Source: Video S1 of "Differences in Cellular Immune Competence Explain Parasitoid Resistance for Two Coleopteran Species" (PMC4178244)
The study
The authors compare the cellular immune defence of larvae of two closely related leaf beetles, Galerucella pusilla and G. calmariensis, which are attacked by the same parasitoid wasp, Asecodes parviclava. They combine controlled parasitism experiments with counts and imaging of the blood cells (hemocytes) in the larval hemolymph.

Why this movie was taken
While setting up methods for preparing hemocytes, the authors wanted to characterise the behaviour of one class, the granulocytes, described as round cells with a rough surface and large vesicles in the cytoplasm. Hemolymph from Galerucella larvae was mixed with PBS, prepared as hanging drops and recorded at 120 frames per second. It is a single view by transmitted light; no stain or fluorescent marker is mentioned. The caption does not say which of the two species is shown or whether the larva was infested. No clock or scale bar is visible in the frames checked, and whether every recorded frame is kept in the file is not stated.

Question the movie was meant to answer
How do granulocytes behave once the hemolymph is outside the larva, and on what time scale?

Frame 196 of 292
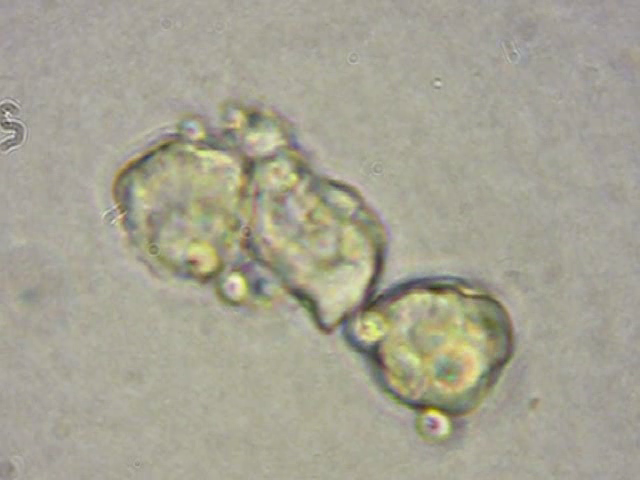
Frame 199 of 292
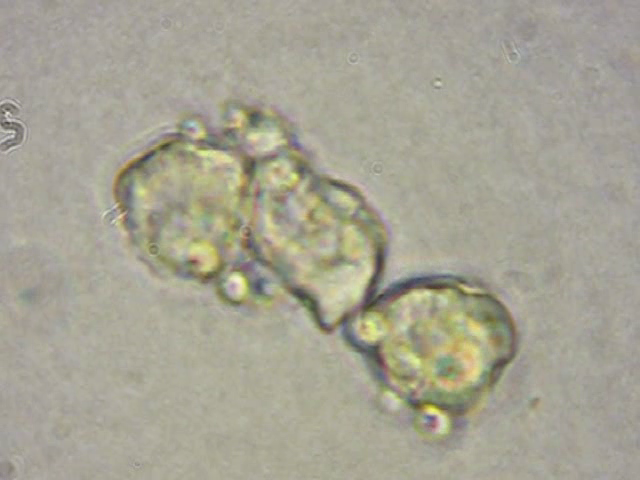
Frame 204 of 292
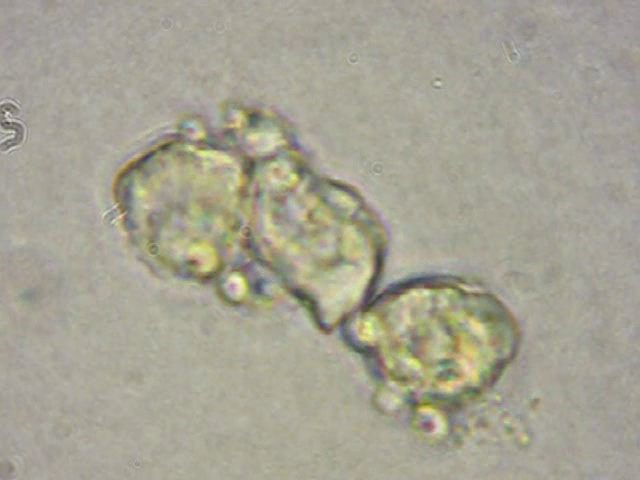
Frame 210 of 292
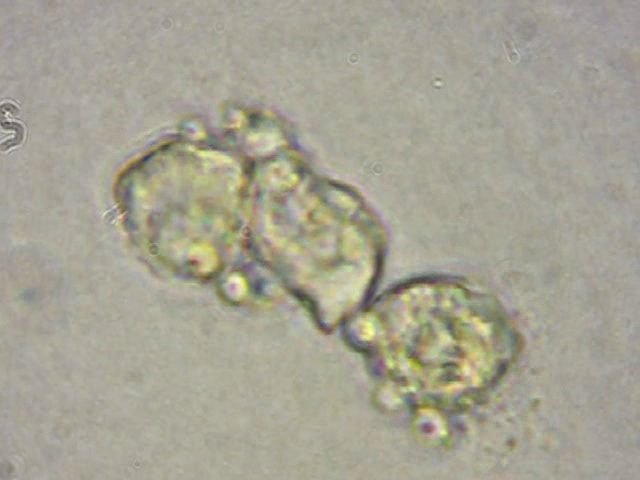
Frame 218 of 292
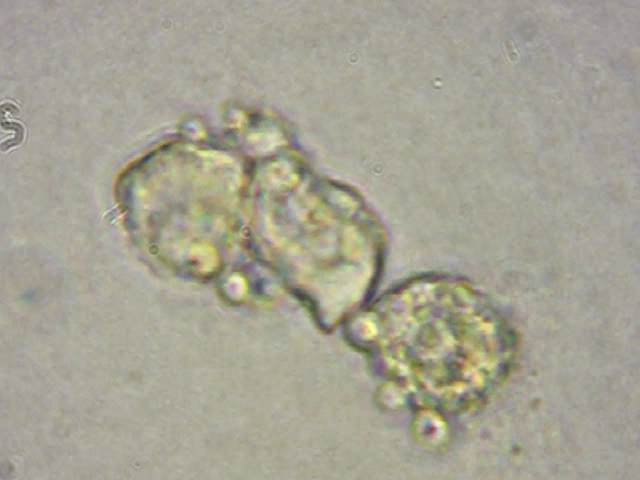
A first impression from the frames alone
Breakdown of the interior follows the first leak and may spread as a front. Frames: at 200 the oval pocket is still enclosed. By 204 it is less defined and the lower margin is uneven. By 208 to 210 much of the interior and upper side are granular while the far bulge is still clear, and by 217 the bulge is granular too. Inference: the first opening may let in calcium or drop fluid that destabilises further compartments in order of distance, so one leak propagates into a near-whole-cell conversion. Simultaneous breakdown, with the bulge merely filled late by cytoplasm, is the main alternative.

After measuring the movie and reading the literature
No clear breakdown wave in one bursting cell
In the one beetle blood cell filmed, the inside turned grainy in scattered patches over roughly ten to fifteen frames after material was first seen leaving, and the timing does not show a wave spreading from that leak, although a fast one cannot be ruled out.

What cannot be tested comes first. There is one cell (1 of 1), no dye and no second movie, so neither the cause of breakdown nor a role for calcium or fluid entry can be judged.

A Galerucella granulocyte in a hanging drop rounds up, spills debris at the lower right from frame 200 and becomes grainy. The upper-right bulge is still clear at 208-210 and granular by about 216. Two neighbouring cells stay flat, so focus and compression do not explain it. The first reader's visible sequence is therefore largely right; the spreading is what fails.

I timed the change at 85 points. Half-times spread around frame 207.7 (IQR 206.1-209.7), wider than a synthetic simultaneous change, so breakdown is staggered. Its slope with distance from the leak is 1.04 frames per 100 pixels (95% CI -1.72 to 3.96); two texture measures give 2.48 and 2.22, also with intervals including zero. Synthetic fronts lasting 6-10 frames, with realistic patchy timing, gave pattern slopes of 5.7-7.9, above the real interval. A 3-frame front gave -0.8 to 6.6 and cannot be excluded.

Some measurements favour the front. Texture onset bins rise from near to far (202.5, 203, 205, 208.5), though over few, correlated points. The oval pocket and the rim by the leak begin changing at 200. Others oppose it: the rim by the leak reaches its half-time only at 213, and pattern bins are late both near and far. The late bulge may simply be a clear pocket filled last; this is inference. I first thought the centre led, but a simultaneous synthetic change produces much of that order, so I withdraw it.

Change also precedes visible spill. Motion-compensated interior change exceeds its earlier maximum by 192-193 and is three times baseline at 195, while a neighbour stays flat. Bulges merge at 195-196. This cell had been losing its lobes more slowly throughout the earlier frames supplied, and central granularity rises only at about 202, so this is faster rearrangement, not proven granulation. Debris dates only the latest possible first opening.

The paper reports rupture of one granulocyte in about 50 ms and proposes local cargo delivery; its figures and supplements opened show no internal order. Internal change before rupture is known in pyroptosis and NETosis, and release by rupture in Drosophila crystal cells. What remains new is a single-cell timing sequence. An impermeant dye with a calcium indicator, filmed fast in several cells, would decide.

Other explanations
(1) Front spreading from the leak. For: texture bins, oval pocket and rim start at 200, bulge last. Against: slopes include zero; the pattern measure disfavours 6-10 frames. A front of about 3 frames or less, or one hidden in patchy timing, is not excluded. About 20%.
(2) Unseen pore before frame 193, leading to swelling, bulge fusion and spill. Fits the pre-spill change; no dye. Compatible with the best explanation or (1); about 35%, not exclusive.
(3) Optical unmasking: pre-existing granules become visible as clear fluid drains or the cell thins. Fits the granular cytoplasm in Table S1; no marker to test it. About 30% as a main contributor, not exclusive.
(4) Centre-first breakdown: I claimed this before the check and withdraw it. A simultaneous synthetic change gives the same centre-to-edge rho in the pattern measure (0.33-0.53; real 0.25-0.39). Texture is only somewhat above it (real 0.31-0.46; synthetic 0.13-0.26). About 15%.
(5) Focus, vibration or compression artefact: neighbours flat. Under 3%.

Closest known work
Nearest: PMC4178244 (opened), the same movie: rupture and its duration are reported. What is left is only the within-cell timing in one cell.
PMC6294780 (opened): macrophage pyroptosis; organelle damage precedes membrane rupture; dyes, many cells, minutes.
PMC6138659 (opened): neutrophil NETosis; internal swelling and rounding precede rupture, over about two hours.
PMC7023112 (opened): review; Drosophila crystal cells release PPO2 by rupture, crystals then dissolve; no subcellular timing in passages read.
PMC10321396 (opened): lepidopteran granulocyte degranulation, not whole-cell rupture.
PMC6889498 (opened): cricket granulocytes watched live, dying after net formation; no such timing in passages read.
PMC12295968 (opened): horseshoe crab amebocyte degranulation, calcium added; bulk assay.
Ten searches surfaced no leak-driven intracellular front in hemocytes; they match titles and abstracts of open papers only.

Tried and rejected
Withdrawn after the check: centre-first order (the pipeline makes it), 'near-simultaneous' (real spread exceeds the synthetic simultaneous spread), and exclusion of a 3-frame front (lost with patchy timing). Texture half-time map: rho with leak distance -0.25, but bulge edges raise the baseline and many points never rise. Source scan: favours centre/left, same geometric bias. Raw pre-spill activity: confounded by bulge motion, repeated with flow compensation, which may leave deformation. Bulge and upper-region texture falls rather than rises, so the bulge is mostly missing from the texture onset test and its granulation is judged by eye.

